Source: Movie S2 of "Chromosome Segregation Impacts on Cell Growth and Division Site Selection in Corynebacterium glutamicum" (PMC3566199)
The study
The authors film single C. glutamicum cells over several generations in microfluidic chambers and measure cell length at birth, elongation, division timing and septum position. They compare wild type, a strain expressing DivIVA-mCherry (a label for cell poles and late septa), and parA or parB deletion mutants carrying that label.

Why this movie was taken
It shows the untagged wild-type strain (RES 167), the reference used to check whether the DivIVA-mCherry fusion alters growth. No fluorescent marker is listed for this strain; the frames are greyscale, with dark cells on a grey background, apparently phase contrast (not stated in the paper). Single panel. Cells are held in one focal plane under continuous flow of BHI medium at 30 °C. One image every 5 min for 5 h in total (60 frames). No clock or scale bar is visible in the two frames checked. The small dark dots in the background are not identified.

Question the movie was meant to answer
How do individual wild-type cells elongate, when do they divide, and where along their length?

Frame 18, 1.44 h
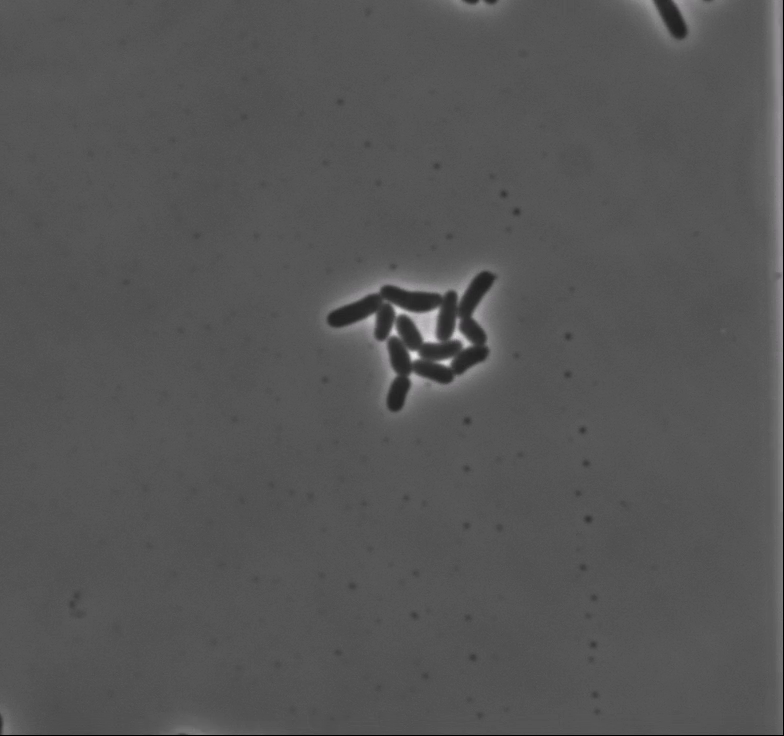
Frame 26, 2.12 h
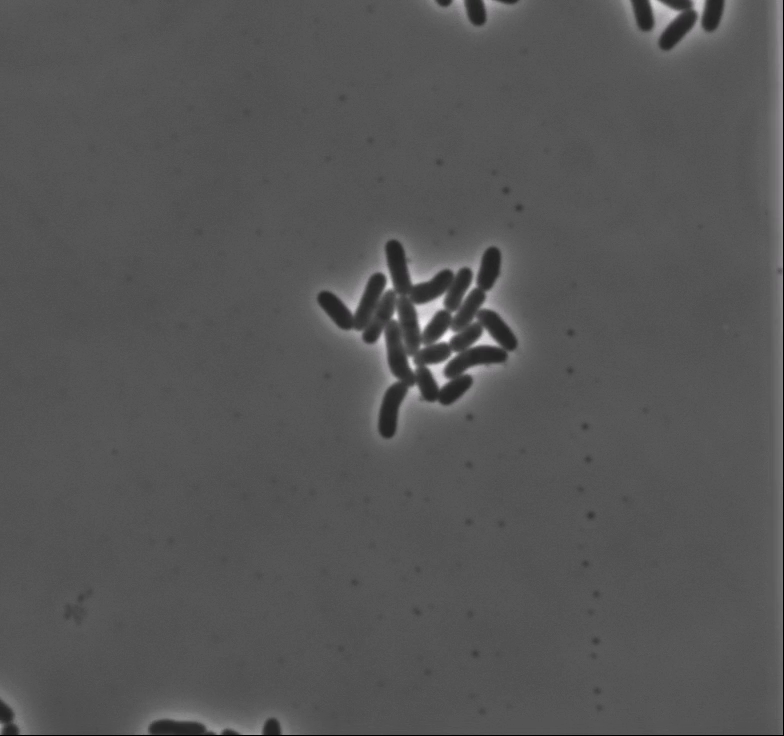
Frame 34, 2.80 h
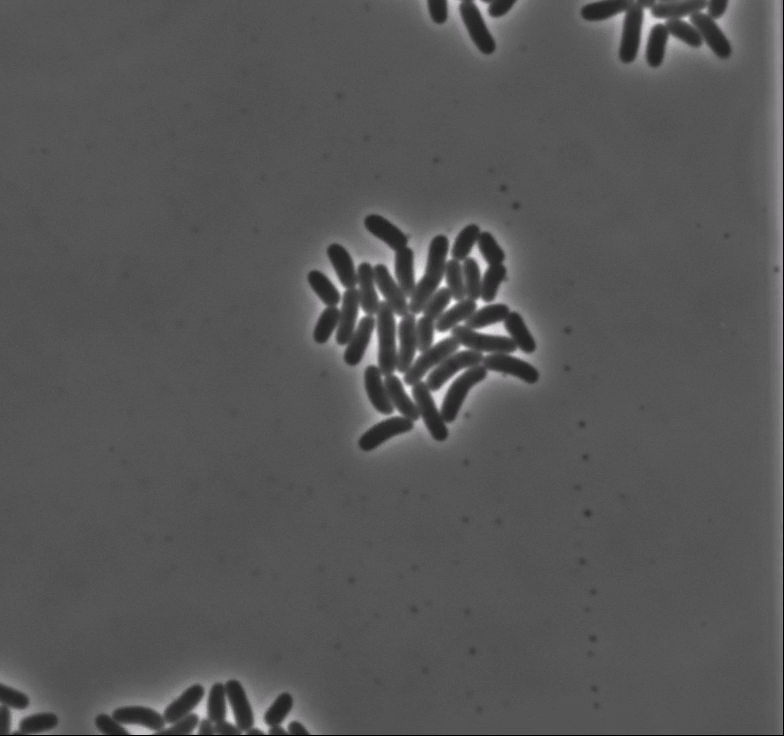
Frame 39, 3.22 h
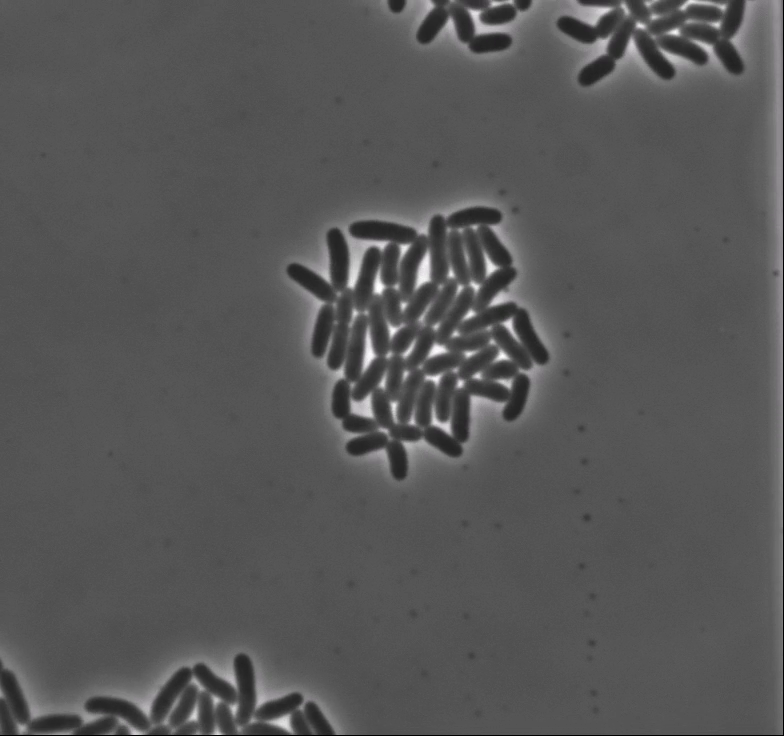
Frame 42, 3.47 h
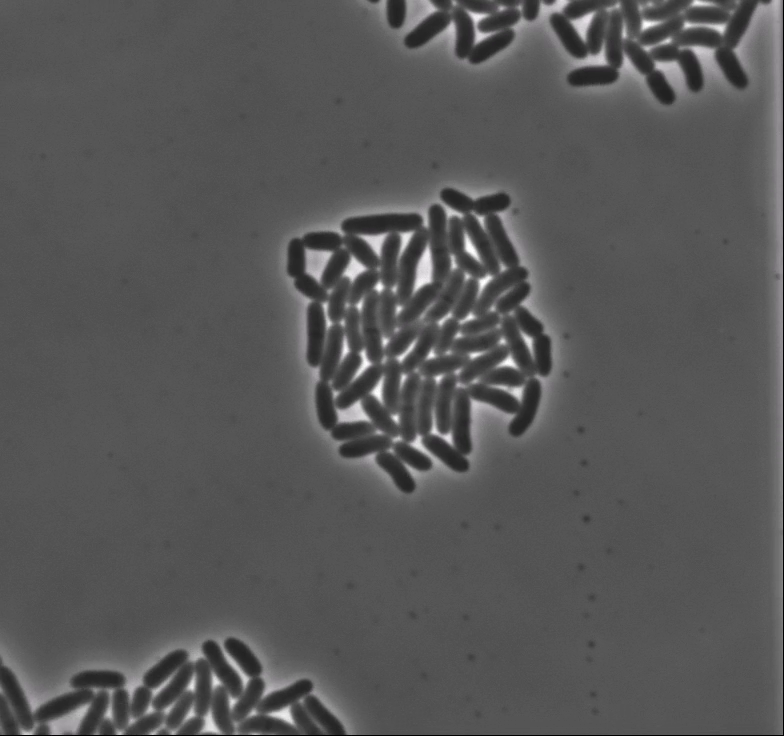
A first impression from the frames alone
One lineage appears to stay unusually long for about five generations while keeping ordinary cycle times. Seen: the chain can be followed with moderate confidence. The bowed rod is present by 0.85 h and splits by 1.95 h. Its outer daughter is the topmost rod, which splits by 2.80 h. The outer daughter of that division tips over to become the long margin rod, which splits by 3.73 h. One of its daughters splits by 4.41 h, and the outer daughter is again about twice as long as its sister and still undivided at 5.00 h. Cycle lengths are roughly 1.1, 0.85, 0.93 and 0.7 h, so these are not delayed divisions. Established: if cells add a roughly constant length per cycle and divide near the middle, a birth-length excess should halve each generation. Inference: something renews the excess, such as a pole that keeps growing faster, repeated off-centre septa, or more free medium at the margin. The earlier notes treat these rods one at a time and do not link them as a lineage. It is a single lineage chosen because it was conspicuous, so chance remains possible.

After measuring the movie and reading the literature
One edge lineage of bacteria stayed long
In a growing patch of rod-shaped bacteria, one line of descent at the rim was born longer than average for about five generations without dividing late, but at least one other line was equally long over three births, so ordinary size inheritance is enough to explain it.

The test that matters most came out against the claim. When every track is measured by the same rule, the followed line is long but not exceptional: 7th of 47 three-birth chains, behind lines through cells 10-26-69 and 16-42 or 16-43. Correcting one early split in the followed line would lift it to about third. Replication in other colonies and movies was not run.

What the first reader saw is otherwise there. The long rods on the upper rim are one line of descent, with every division visible and the same links in the tracking up to frame 46. Early in life its five cells measured about 51, 54, 60, 64 and 69 px, against 43 +/- 8 for the colony and 46 +/- 7 at the rim. Division was not delayed: about 66, 51, 56 and 41 min. Most septa were near the middle; only the last traced division was strongly unequal, 59 against 30 px.

Is something renewing the length? Old poles do not give longer daughters across 29 divisions (18 longer, then 15 after width correction), although the followed cell kept the older pole at 4 of 4 divisions. Off-centre septa explain one step of five. Rim births are longer, but about half of that vanishes after width correction, and proportional growth at the rim was not significantly higher. None of these is established as a cause.

Size inheritance alone may suffice. Mother-daughter slopes are 0.5-0.6, about what an adder gives, and simulated trees produce an equally long best line in 2-46% of runs, depending on assumptions. Three results point the other way. This line has the highest time-averaged relative length of 106 cells, by a small margin. Its third birth is a 98.6th-percentile deviation from the regression. Length rises across the five births, though the length conventions are mixed. A special state in this branch is therefore not excluded, but one line chosen for being conspicuous cannot show it.

The source paper plots isolated long wild-type births near 2.9 and 3.75-4.0 h in Fig. 2B, without linking them by descent; Fig. S1 has no wild-type panel. The nearest work opened, PMC8594916, finds C. glutamicum near-adder, which already implies size memory over a generation or two. What remains is one illustrative case.

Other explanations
1. Older or faster pole renews the length (about 8%). For: the followed cell kept the outer, older pole at 4 of 4 divisions (by eye) and was the longer sister at 3, equal at 1. Against: over 29 divisions the old-pole daughter takes 0.511 +/- 0.009 of length (18/29 longer, p=0.28), 0.503 width-corrected (15/29, p=0.82); the other half of 92 was equally long (51 vs 52).

2. Repeated off-centre septa (about 4%). For: the last division, 59 vs 30. Against: the other four have shares of about 0.55, 0.53, 0.53, 0.50.

3. Better supply at the rim. A possible contributor to the best explanation. For: rim births are longer and absolute elongation is 37 vs 26 px/h. Against: proportional rate does not differ (0.72 vs 0.67 per h, p=0.32, 37 vs 36 tracks); the width correction removes about half of the birth-length difference.

4. Measurement artefact as the whole effect (about 5%). Phase halo enlarges rim cells, early split calls shorten others.

5. Wrong descent links (about 3%). No ambiguous jump was seen.

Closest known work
PMC8594916 (passages opened) is nearest: C. glutamicum in 2-D microfluidic colonies, division against birth length slope 0.91 +/- 0.16 (near-adder), asymptotically linear elongation, larger HADA area at the old pole. Same: inheritance of size by about half. Differs: population averages; no persistent long line in the passages read.
PMC10793411 (passages opened): 3345 C. glutamicum cycles, adder, added size nearly independent between generations. Same rule; no outlier line in the passages read.
PMC3566199 (source, opened): same movie; plots birth lengths, does not link them.
PMC9678360 and PMC5506092 (mycobacterial asymmetry): found, not opened.
What is left as new: one example of a line that stayed long for five births, with another line about as long.

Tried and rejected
Uniqueness of the line by a uniform rule: rejected, 7th of 47 chains. General old-pole advantage: not found, 18/29 and 15/29. Higher proportional growth rate at the rim: not found. Early segmentations over-split cells and were replaced; a check returned nothing and a check failed on a script error. The tracker's early split of 8 (30 vs 48 px) was replaced by frame 24 values. The a check overlay has wrong axis limits; only its printed lengths were used. One literature search found nothing relevant. Not run: tracking of neighbouring colonies, other movies, or the central colony after frame 46.

